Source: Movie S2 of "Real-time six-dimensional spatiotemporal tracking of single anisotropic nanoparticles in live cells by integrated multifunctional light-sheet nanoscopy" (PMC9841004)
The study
The authors build a light-sheet microscope that follows the position, speed and rotation of single gold nanorods (5 x 15 nm), bare or coated with fucoidan (Fu-AuNRs), on and in living cultured cells.

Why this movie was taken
A549 human lung cancer cells were treated with dynasore hydrate, used to inhibit receptor-mediated endocytosis, and incubated with Fu-AuNRs for 4 h. Fu-AuNRs at the upper cell membrane were then imaged every 20 min over 1 h. Four rows: 0, 20, 40 and 60 min, each a record of about 40 s. Right: scattered-light images (not fluorescence) in two channels, LSPR (long-axis plasmon, 698 nm p-polarised light sheet) and TSPR (short-axis plasmon, 532 nm s-polarised). Brightness depends on rod orientation; a cylindrical lens makes spot shape depend on z. Left: intensity (RSI) against time; red is presumably LSPR and green TSPR, drawn on stacked scales. The cartoon on top is a schematic, not data. Scale bars 1 µm.

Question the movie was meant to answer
How do the nanorods move and rotate at the upper membrane under dynasore, and does this change over the hour?

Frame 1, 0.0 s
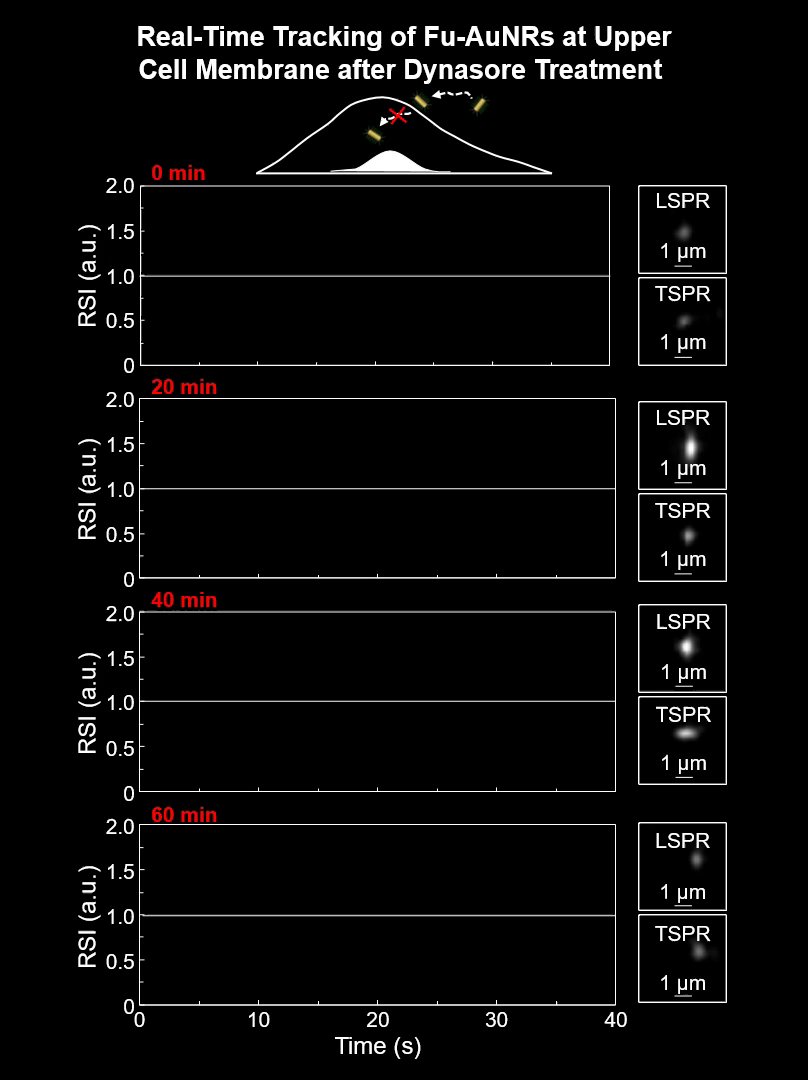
The system is the upper plasma membrane of A549 lung cancer cells, with single fucoidan-coated gold nanorods serving as probes of what the membrane lets a bound cargo do. Fucoidan is a sulfated polysaccharide; in other cells it binds surface proteins such as class A scavenger receptors and selectins (PMC7459501), though which receptor holds it here is not shown. Normally, bound cargo gathers in an invaginating pit, and the GTPase dynamin constricts the neck until the vesicle separates. Dynasore inhibits dynamin, so rods should still land and bind but rarely be cut free into the cytoplasm. Dynamin-independent uptake may remain, and dynasore also disturbs membrane cholesterol and actin (PMC4396812).

Rods of this size turn over in about a microsecond when free in water (PMC10885195), too fast for ordinary video frames to follow. Flicker that a camera can catch would therefore mean a rod already slowed by its attachment but still reorienting; one held at several points or in a stalled pit should flicker less.

At the start of each of the four records, a rod scatters in both channels. Long-axis scattering is strong at 20 and 40 min and weak at 0 and 60 min, which probably reflects different momentary orientations, or heights in the light sheet, rather than a trend over the hour. The differing spot elongation suggests different heights too. The intensity traces are still empty, so motion cannot yet be judged, and the cell itself is not visible.

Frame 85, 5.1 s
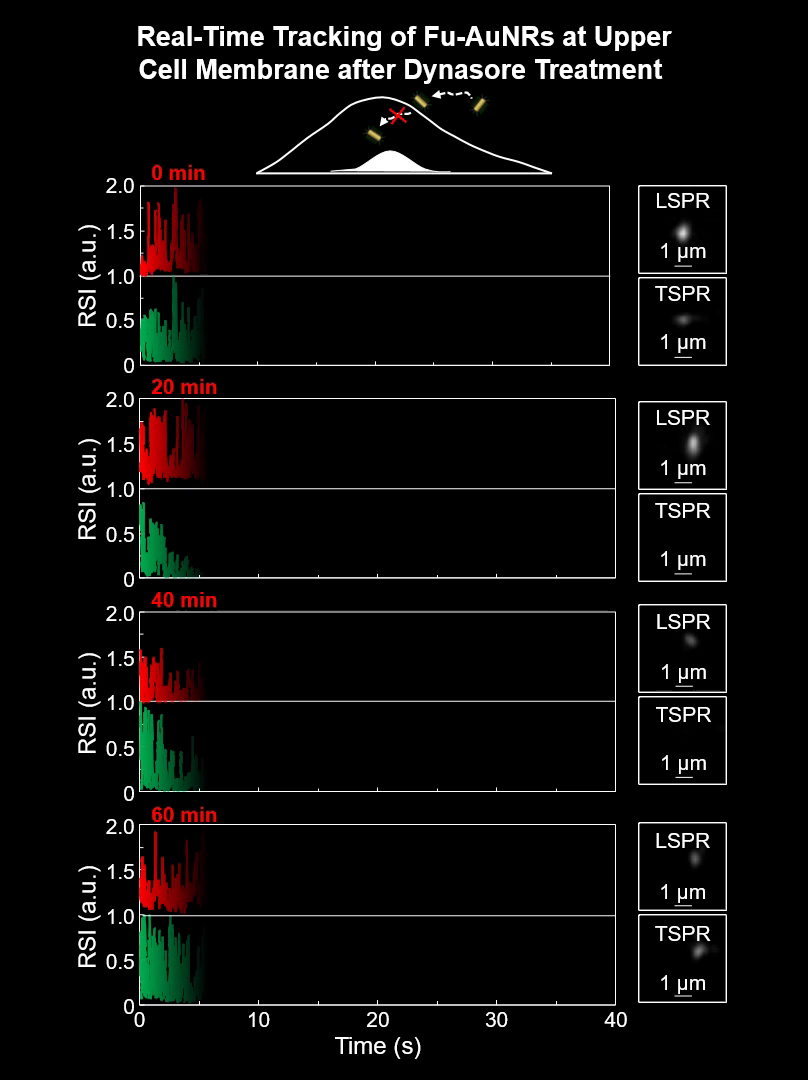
The rods keep reorienting on the membrane without travelling far, as expected for cargo that is bound but not pinned. In all four records both signals flicker rapidly, while each rod's spot stays within roughly a spot width of where it began. The flicker is slow enough to see, so the attachment is already braking each rod; a short fucoidan–receptor link, or a few contacts that shift, would probably do this.

The records differ in detail. The 0 min rod flares in both channels near 3 s, and the 60 min rod keeps strong short-axis scattering. At 20 min the short-axis signal fades almost to nothing while the long-axis signal stays strong, so the rod has not left; it may have settled into a narrower range of tilts. At 40 min both signals weaken, which could be reorientation or a small height change in the light sheet.

The starting brightness differences were indeed momentary: the 40 min rod has since dimmed and the 0 min rod brightened. No trend across the hour, and no sign of uptake, is evident yet.

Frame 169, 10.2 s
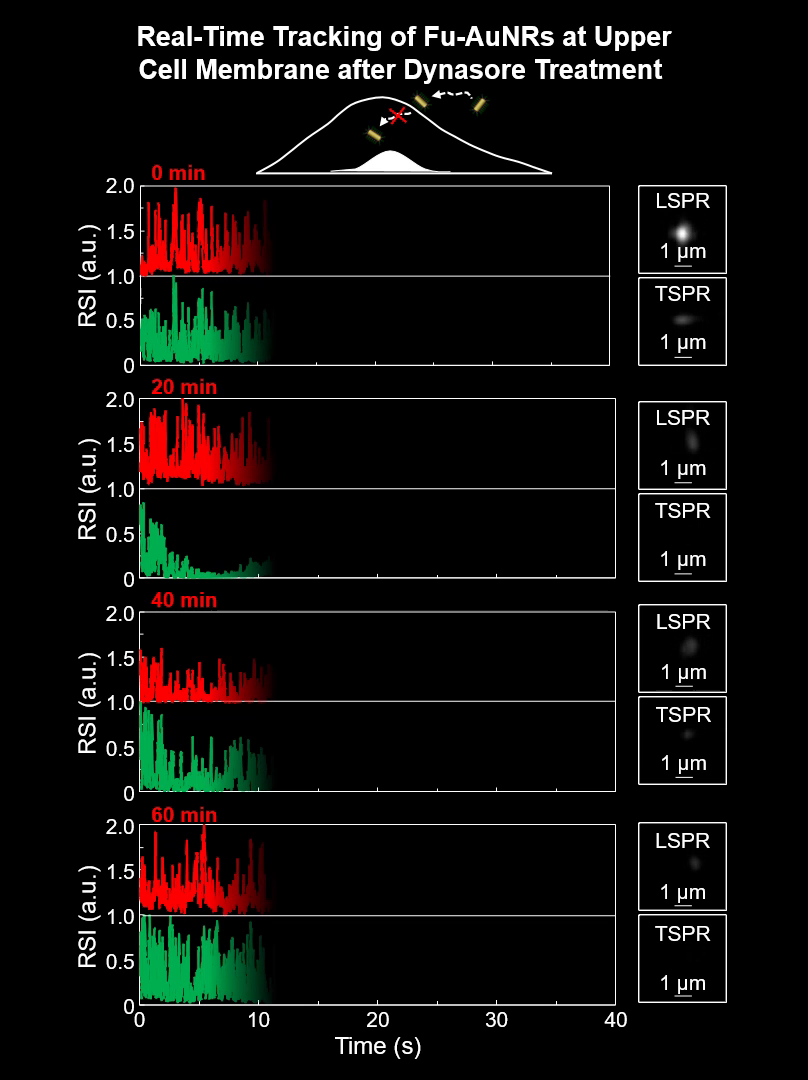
The rods stay bound and keep reorienting, each still within about a spot width of its place, so the membrane is holding them without locking them. The 60 min rod flares in both channels near 5.4 s, its spot sitting about 0.3 µm to one side as it does so. Its long-axis peaks then drop below 1.5 at 7–8 s while short-axis peaks stay near 0.75, and both flare again near 9.3 s: it turned or shifted briefly and came back. The 40 min rod's short-axis signal also partly returns, so its dimming was not uptake or loss.

The 20 min rod weakens my earlier idea that it had settled into a narrower range of tilts. Its long-axis signal still swings widely while its short-axis signal stays near zero from about 5 to 8 s, then recovers slightly. Rapid rotation continues, so the slow fade and return on top of it more likely reflects a gradual change in the membrane patch's tilt or height, though uneven illumination between the two sheets could do the same.

No rod yet shows the lasting loss of rotation expected of cargo stuck in a stalled pit, and the rows do not order by time.

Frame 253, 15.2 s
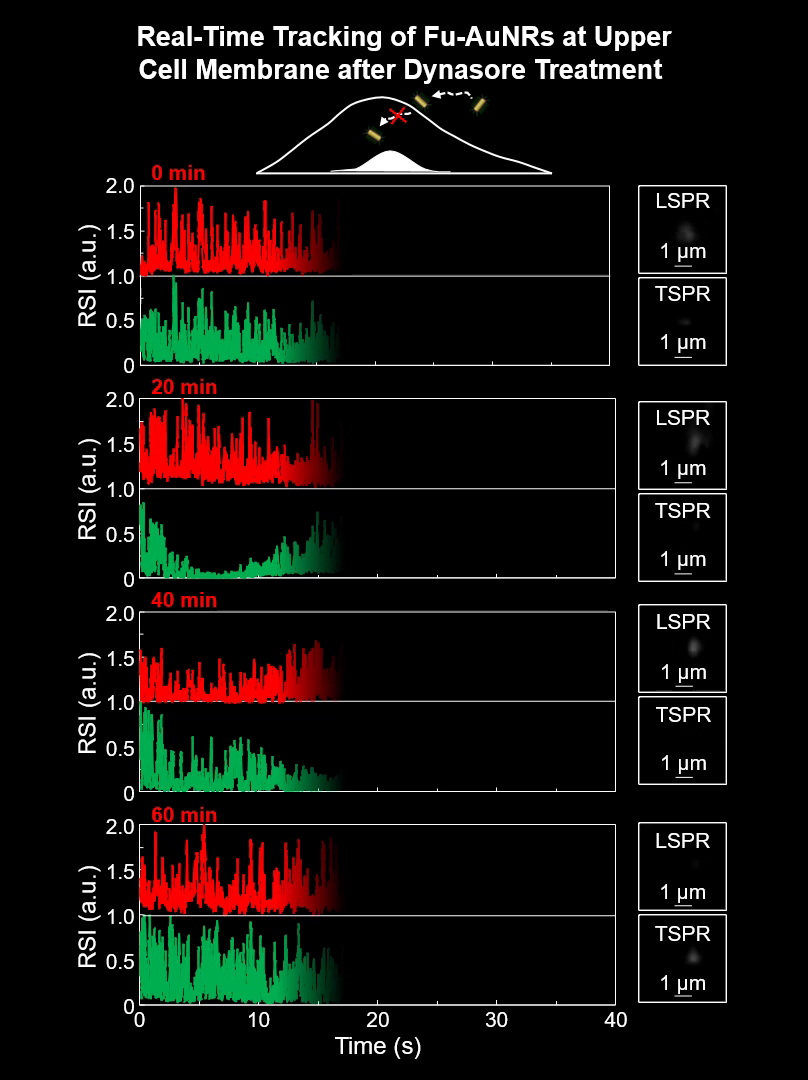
The membrane still holds each rod in place while it rotates, but the 40 min rod now seems to be shifting its average orientation. Between about 9 and 15 s its long-axis peaks climb from roughly 1.45 to 1.7 while its short-axis peaks sink from about 0.6 to 0.3. Drifting out of focus or into the cytoplasm would be expected to dim both signals, so this opposite change favours a slow tilt of the rod, its tether or the membrane beneath. A height change across two imperfectly matched light sheets remains possible.

Rapid flicker continues on top of this shift, so the rod is biased rather than locked. At 20 min the short-axis signal has regained peaks near 0.7, so that rod's earlier loss was reversible too. As dynasore's block predicts, no rod shows clear uptake, though these seconds-long records cannot prove it.

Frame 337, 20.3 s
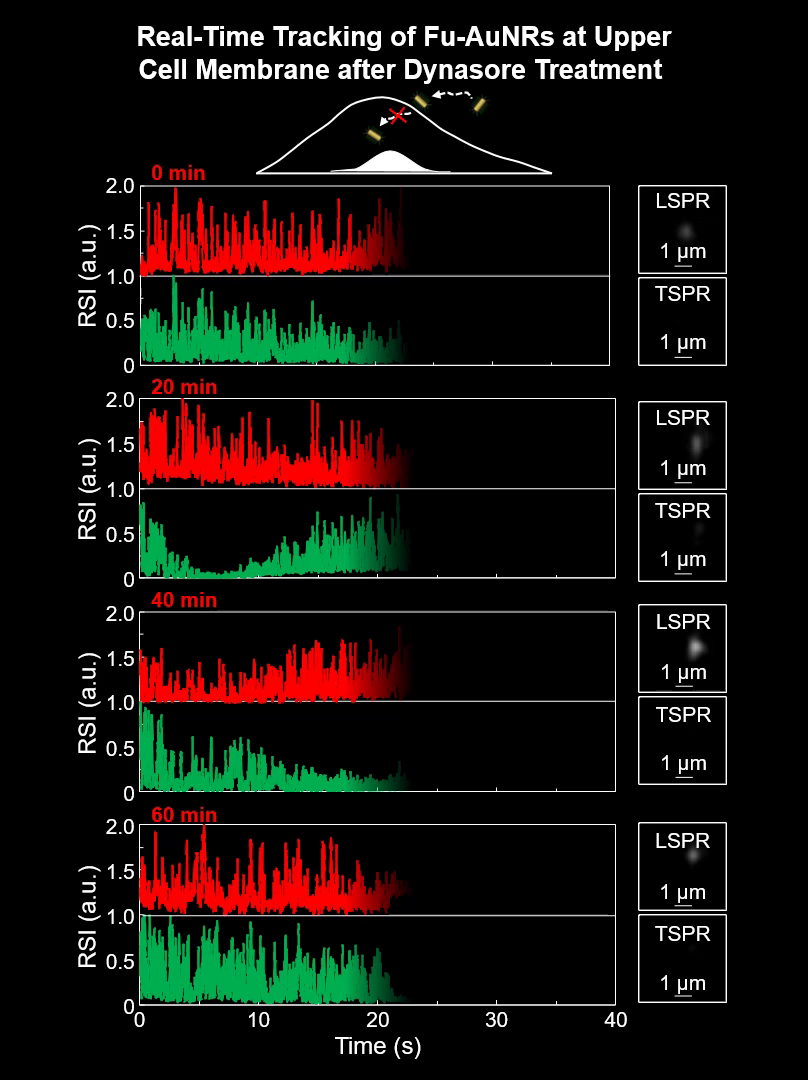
The membrane keeps all four rods bound, but slow changes in their average signals now outlast the rapid rotation. The 40 min rod's shift has become a sustained state: its long-axis peaks have levelled off near 1.7 while its short-axis peaks have sunk to about 0.2–0.25. The tether or local membrane probably favours one range of orientations, yet strong long-axis flicker shows the rod is still not locked.

The 20 min rod has completed a slow loss and recovery, with short-axis peaks back near 0.9, roughly their starting level. Its long-axis peaks sagged below 1.5 from about 11 to 14 s, as the short-axis signal returned, but at the start both signals were high together. This is not the simple trade-off seen at 40 min; a change in height or uneven illumination remains as likely as a membrane tilt.

The 0 min rod flares along its long axis near 20.3 s and dims again in place, another brief reorientation. At 60 min the behaviour changes: after about 20.6 s short-axis peaks fall from 0.6 toward 0.1 while long-axis scattering narrows to a band near 1.3, so that rod may be losing its freedom to turn. No rod shows clear uptake.

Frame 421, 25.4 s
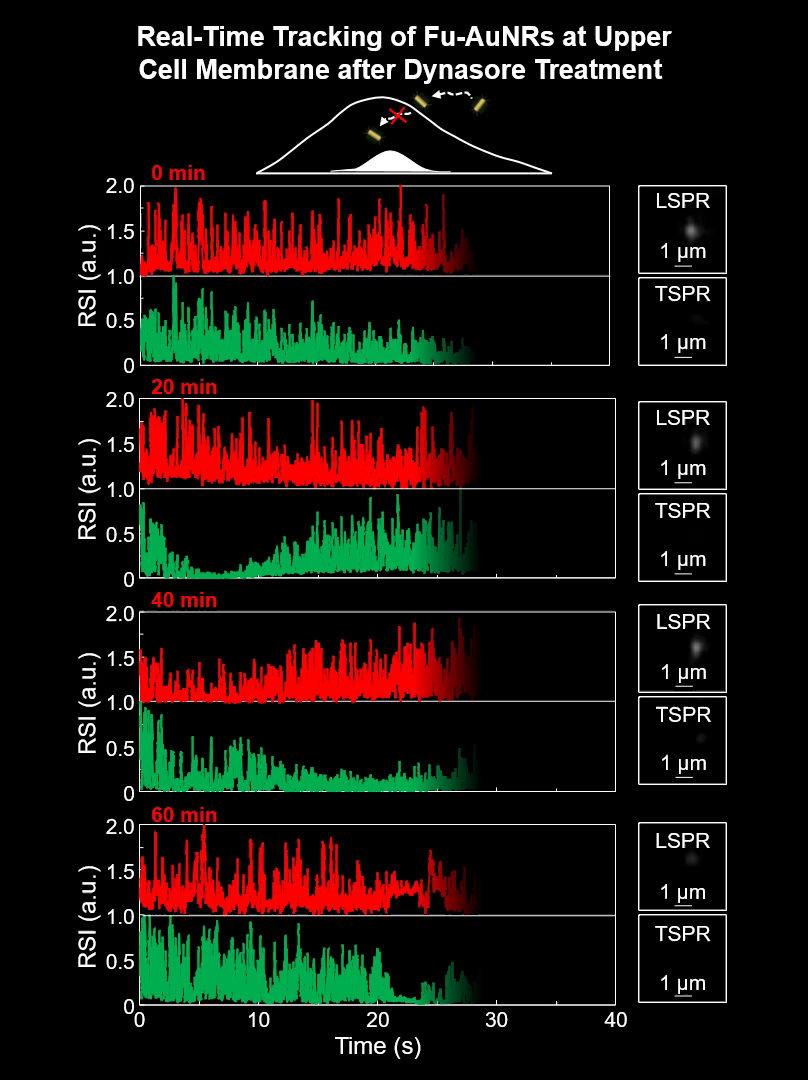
The membrane briefly stops the 60 min rod, the first clear pause in any record. From about 21 to 23.5 s its long-axis signal stops swinging and holds near 1.3, while its short-axis signal falls almost to zero. The spot also shifts about 0.35 µm to one side and stops jittering: its scatter there is about 0.04–0.09 µm, against 0.11–0.16 µm for equally bright moments earlier. The rod has therefore not left; it is probably gripped at one orientation at a nearby site by extra fucoidan–receptor contacts or a snug membrane fold, although a tilted rod can look displaced. Long-axis scattering then jumps to about 1.7 near 24.5 s, short-axis peaks partly return, and after about 26 s the spot is back at its usual place.

Resumed rotation alone does not exclude uptake. Transferrin-coated nanorods in other cells rotate, fall quiet for tens of seconds in clathrin pits, then rotate again once the vesicle is cut (PMC5638882). Here the pause lasts under 3 s and the rod returns to where it was, so a reversible grip is likelier. One short pause cannot show that dynasore caused it.

At 40 min, short-axis scattering may be returning while long-axis peaks stay high. If that lasts, the orientation bias is loosening or the rod's height is changing. The other two rods keep rotating in place.

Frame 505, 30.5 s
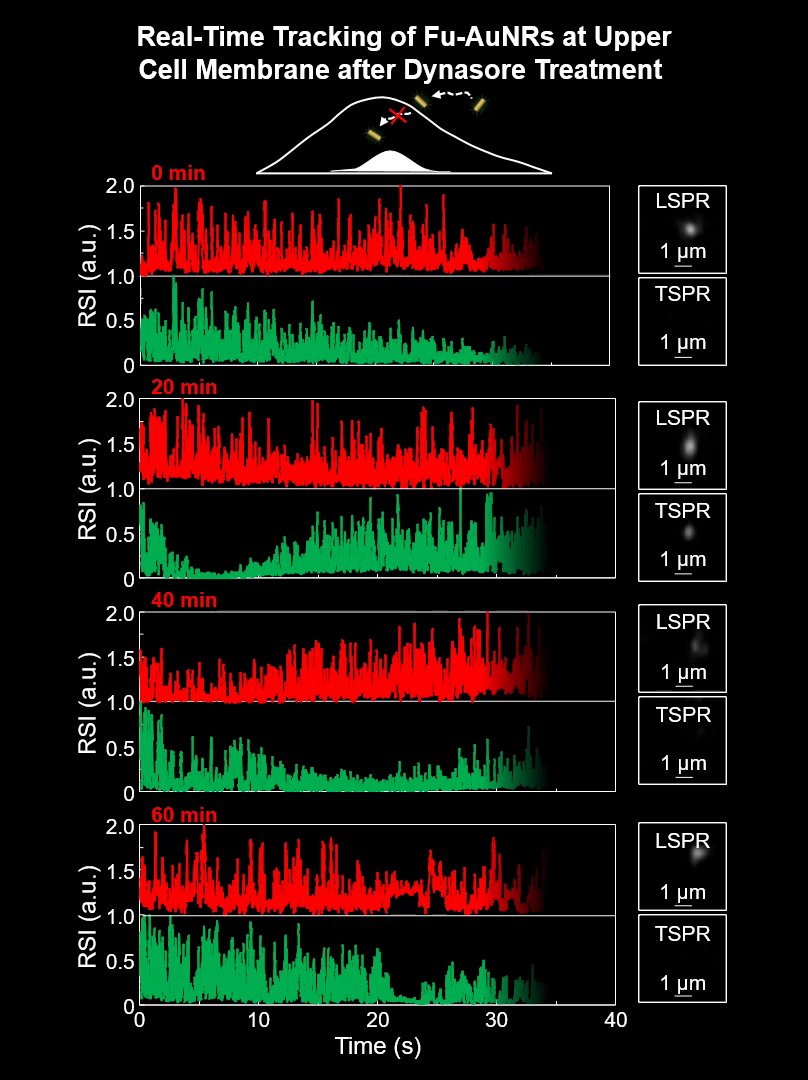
The membrane's hold on the 40 min rod is probably loosening. Short-axis peaks, about 0.2 during the biased phase, now reach 0.4–0.6, while long-axis peaks stay high and touch 2.0 near 29 s. The returning short-axis flashes come from the rod's own spot, now a few tenths of a micrometre from its early place. Because both signals are strong, the rod may be sweeping a wider range of angles rather than tilting straight back. A move into brighter parts of the light sheets could also raise both, and a second scatterer, probably another rod, has begun to appear about 2 µm away in the short-axis channel since about 27 s, which fits membrane rising into the sheet or a neighbour drifting in.

The 60 min rod rotates again after its pause, with a long-axis flare to about 1.85 near 30 s. Its short-axis peaks recover only to about 0.5, half their early height, so its average orientation or height has probably not fully returned.

The 0 min rod shows a slow fall in short-axis peaks, from nearly 1.0 early to about 0.2–0.3, and its long-axis swings shrink briefly around 28–29 s. Gold scattering does not bleach, so reorientation or a height change is likelier. Its long-axis spot is bright again in place, giving no evidence of uptake. The 20 min rod still rotates actively.

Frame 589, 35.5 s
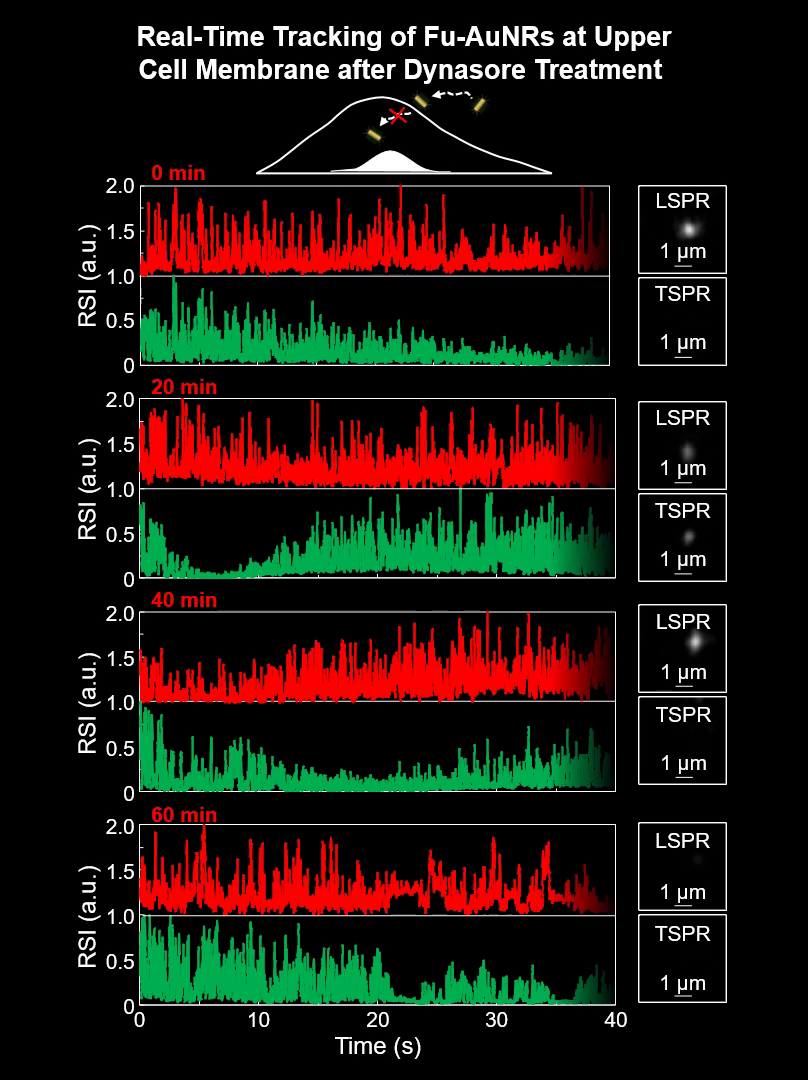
The membrane again restrains the 60 min rod. After a long-axis flare to about 1.8 near 34 s, its swings nearly stop from about 34.5 to 36 s, holding near 1.2, while short-axis scattering falls almost to zero. The spot again sits about 0.3 µm from its usual place, at the same site as in the first hold, and jitters just as little. Small swings then return in both channels, so this hold, like the earlier one, seems reversible. Repeated arrest at one site suggests that contacts form and break at a particular membrane feature; a change of height alone would not obviously still the rod. A second, steadier rod there could imitate this.

The 40 min rod's change has lasted: short-axis peaks reach about 0.7 while long-axis peaks still touch 2.0. The lowest values of both signals have also risen and its neighbour keeps brightening, so a shift in height or illumination is now at least as plausible as a wider range of angles.

The 0 min rod's short-axis signal bottoms out near 34–35 s, when its long-axis swings also shrink, but long-axis flares to about 2.0 near 37.7 s show it was not locked. The 20 min rod rotates on. No rod leaves its neighbourhood, and there is no clear uptake and no ordering by time.

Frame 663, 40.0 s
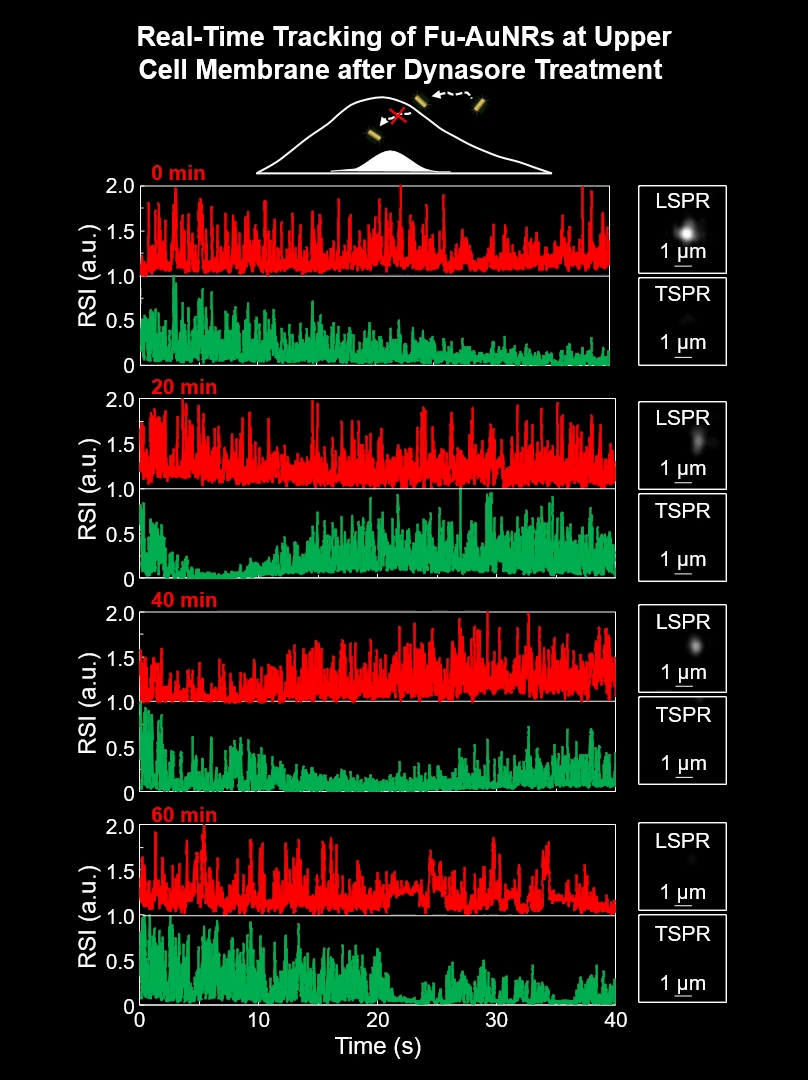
The membrane keeps all four rods bound and mostly rotating to the end of the records. The 60 min rod comes out of its second hold with short-axis peaks back near 0.4 after about 37 s and its spot returning to its usual place, but its long-axis swings stay small and sink toward 1.1. It is moving again, though probably tilted, partly restrained or at another height. The 40 min rod keeps its wider range, with short-axis peaks near 0.7 at 38 s. The 0 min rod still flares along its long axis at about 37.7 and 38.5 s, and the 20 min rod rotates actively. The 20 min rod has ended about 0.3 µm from where it began after a slow drift over most of the record, as if its membrane patch or tether crept; its spot has been elongated throughout, so no late change of height shows. The spot images then appear frozen, so their steadiness is not locking.

Together the records fit dynasore leaving cargo bound but not internalised. Clear pauses appear only at 60 min, possibly reflecting added contacts or a stalled pit, but one rod per time and no untreated comparison in this movie cannot establish a trend or dynamin's role.

